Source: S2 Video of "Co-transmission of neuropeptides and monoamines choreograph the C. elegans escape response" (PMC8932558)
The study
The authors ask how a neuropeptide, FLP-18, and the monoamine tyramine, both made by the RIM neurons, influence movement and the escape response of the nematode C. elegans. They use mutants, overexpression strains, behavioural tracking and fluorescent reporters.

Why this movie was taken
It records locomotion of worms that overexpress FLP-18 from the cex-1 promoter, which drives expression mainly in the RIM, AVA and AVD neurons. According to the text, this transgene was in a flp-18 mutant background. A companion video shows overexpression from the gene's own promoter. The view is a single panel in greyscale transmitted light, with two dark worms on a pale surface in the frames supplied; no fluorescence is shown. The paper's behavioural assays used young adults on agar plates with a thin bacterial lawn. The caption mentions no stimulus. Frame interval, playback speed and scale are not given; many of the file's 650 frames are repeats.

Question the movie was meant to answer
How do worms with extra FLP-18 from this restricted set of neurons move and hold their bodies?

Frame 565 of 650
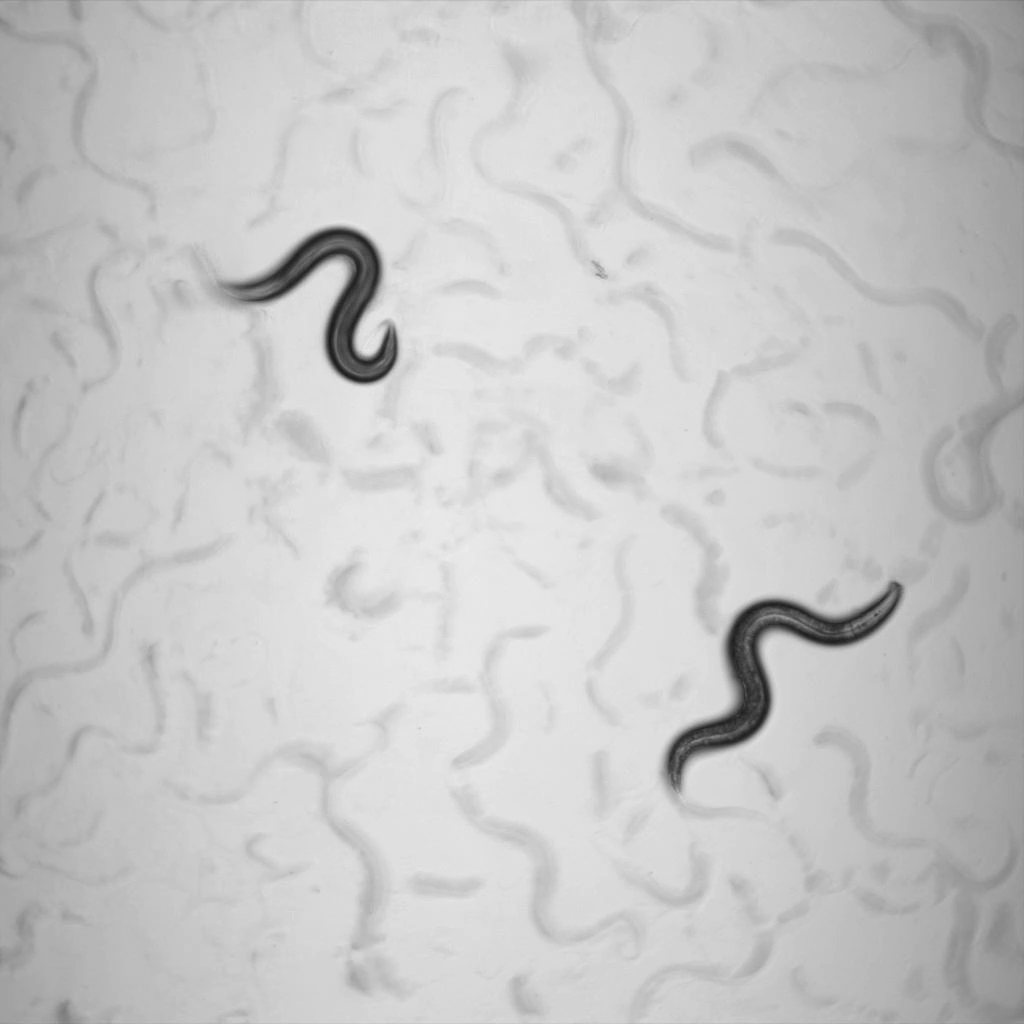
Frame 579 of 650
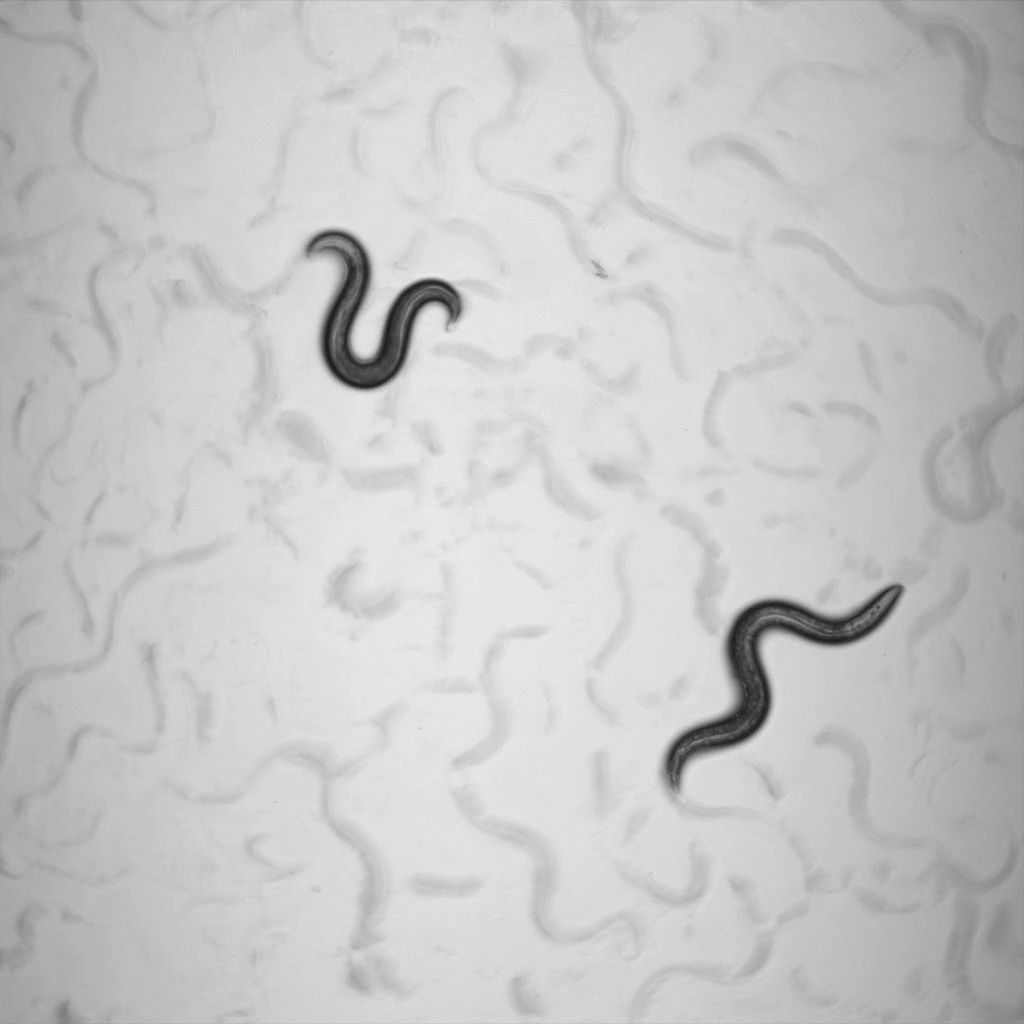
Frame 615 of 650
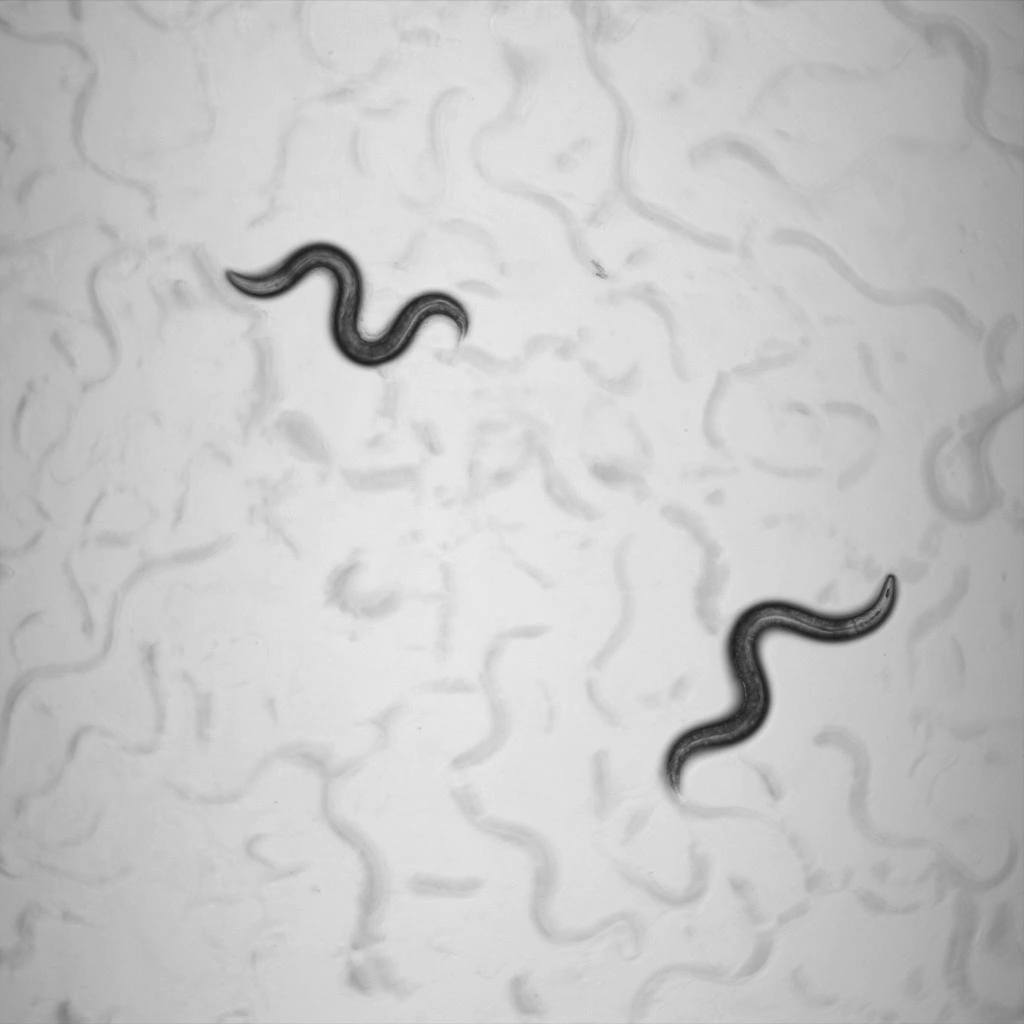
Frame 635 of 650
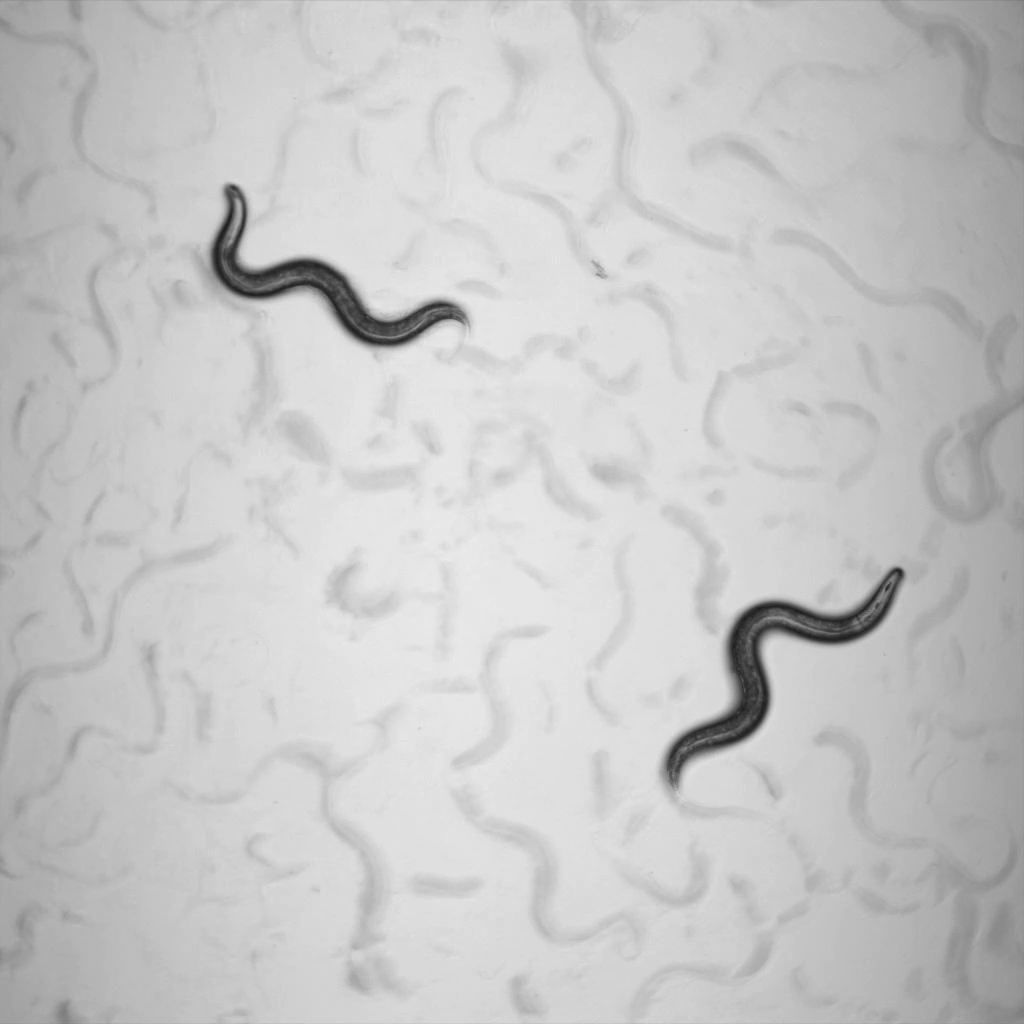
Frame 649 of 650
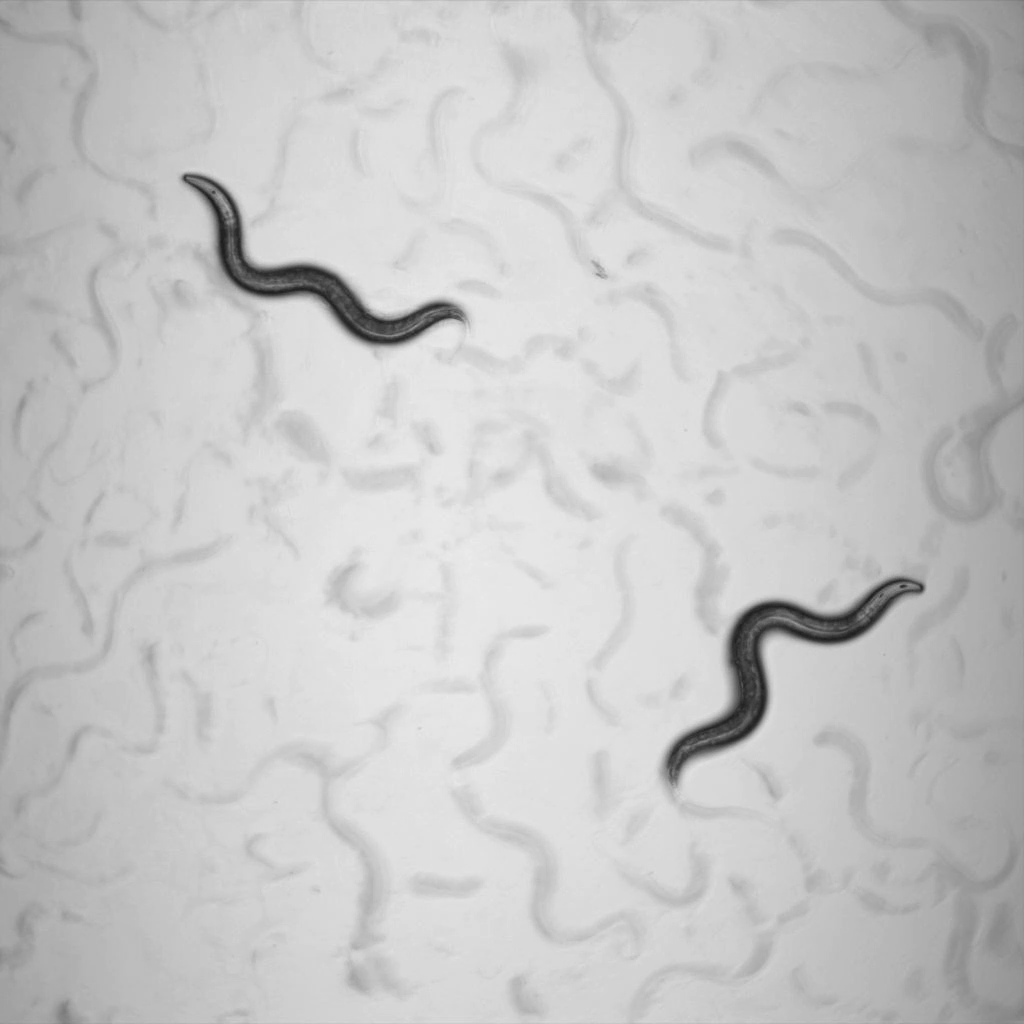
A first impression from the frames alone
The worm reaches forward by flattening its bends over an almost stationary tail, rather than by passing a wave. Seen: from frame 580 to 649 the tail tip and its hook stay almost in place. The deep midbody U becomes progressively shallower, and the head first unhooks and then ends well ahead of where it was. The front half therefore advances while the rear barely moves. Known: normal forward crawling passes bends tailward, so the tail follows the head's path. Inference: after a deep reversal posture, muscle bending may decay in place before, or instead of, being carried off by a B-type wave. This would be an accordion-like recovery state, in which stored curvature supplies the reach and little propulsive drive is needed. It would also explain how front extension can be mistaken for resumed forward crawling.

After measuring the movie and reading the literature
Worm unfolds forward while its tail lags
One worm making extra FLP-18 peptide, after backing into tight curves, moved its front part forward by about half a body length while its tail region advanced about a tenth, as its bends both travelled toward the tail and opened out.

First, what could not be tested. There is no depth-matched wild-type or flp-18 reversal and no muscle or neuron signal in these movies, so neither the cause nor a role of FLP-18 is established. The strong event is one bout of one worm.

The left worm ends the movie by unfolding from a tight serpentine. From frame 583 to 649 its body at 30% of its length advanced 50% of a body length along its own axis, at 85% only 10%, and chord over length rose from 0.48 to 0.86. Midlines overlay it correctly and wild-type crawling gives nearly equal advance along the body, forward and backward, so this is not a tracking effect.

The first reader's 'rather than by passing a wave' fails. Bends travel tailward: zero crossings moved from 29 and 64% of the body to 62 and 85%, and a new head bend entered. Peak curvature of the U held until 619 while much of the extension occurred; then body and tail bends weakened together. Flattening is nevertheless large. The U's angle shrank throughout, and scaling the starting curvature to the final amplitude alone gives chord 0.82, whereas the final shape at the original amplitude gives 0.67. That result favours the reader's flattening and lowers my confidence in a wave-led account.

My explanation, about 60%: forward bending restarts at the head while the rear finishes the reversal, which is seen at 580-599, then the rear stalls as deep bends open. Muscle relaxation, towing and weak B-type drive remain equally untested.

Counts narrow the claim. The tail stalled in 3 of 3 measured forward bouts of this worm (ratios 0.19, 0.06, 0.16) but in 0 of 8 runs of 6 other worms, including 0 of 2 in the other worm of the strain (0.75-0.86). In the two smaller bouts turning did not clearly fall, so flattening is not needed for the stall. Wild type also opened its bends after its omega turn, with ratio 0.84 at first, so part of the effect is ordinary.

The source paper partly contains this: the Fig 2G kymograph of another overexpressing strain shows front bends moving while rear bends stay nearly still and fade. S2 Fig has only averages, and the passages retrieved describe deep, uncoordinated bending. Uncoupled front and rear rhythms are known (PMC5780042), as are elastic straightening (PMC8560089) and dragging of a flattened rear (PMC7877767). What remains is a measurement of unequal advance in one worm: a new case of a known kind.

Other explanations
(1) Pure in-place decay with no wave (first reader's strong form): for, the amplitude-scaling result; against, bends cross 21-33% of the body. About 5%.
(2) In-place relaxation as a major component alongside the wave: for, (a) above and the joint weakening of body and tail bends at 619-649; against, a deep new head bend is active then, and no muscle signal exists. As a contributor about 60%, overlapping the main explanation.
(3) Front tows a stuck or undriven rear: for, low rear advance in 3 of 3 bouts; against, nothing decisive, as force is not measurable. About 30%, overlapping.
(4) Ordinary geometry of any change in bend depth: for, wild type also opened its bends after the omega turn (258 to 178 deg over 30-90% of the body) with ratio 0.84, and an S1 worm (199-339) moved unequally in the opposite direction as its bends deepened (about -32 against -22%, RMS 5.7 to 8.6; its head end was not independently checked); against, ratios there are far from 0.19 in the forward runs. Explains part of the effect with about 60% likelihood, the whole with about 15%.
(5) Tracking, drift or crop artefact: about 2%; overlays are correct, wild type is uniform. Frame 511 was a failed midline and is excluded.

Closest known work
Nearest: PMC8932558 (source, opened): same gene, similar bowed and fading bends plotted in Fig 2G, neither described nor measured as tail stall. What is left as new is only the measured unequal advance in one worm.
PMC5780042 (opened): front and rear forward rhythms can be uncoupled; done by optogenetics, lesion or viscosity, with the tail often faster, the opposite sign here.
PMC3391229 (opened): slip-free crawling with the body following the head and amplitude jumps generated at the head; here rear bends change after they form.
PMC8560089 (opened): muscle inhibition lets the worm straighten elastically; no reversal recovery in the passages read.
PMC7877767 (opened): dop-2 worms on ethanol drag a rear half with flattened bends; other cause, continuous.
PMC6173582 (opened): AS neurons needed for coherent waves. PMC2694797 (opened): unc-7 worms kink instead of passing smooth waves. PMC5965667 (opened): FLP-18 sets reversal length; no posture recovery in the passages read.

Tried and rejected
Amplitude-scaling decomposition: favours flattening for net reach but is not decisive, because neither factor alone gives the whole and it ignores timing; reported as counter-evidence. Cross-correlation wave shifts: support only. Most left-worm frames before about 461 cross themselves and were not tracked. Two S1 tracks (199-343; 55-79) were not counted as forward runs: one went backward on the assumed head end, the other moved too little. Speeds are not compared across movies, as frame intervals are not given. Ten literature searches, openly licensed papers only, found no report of this exact recovery.

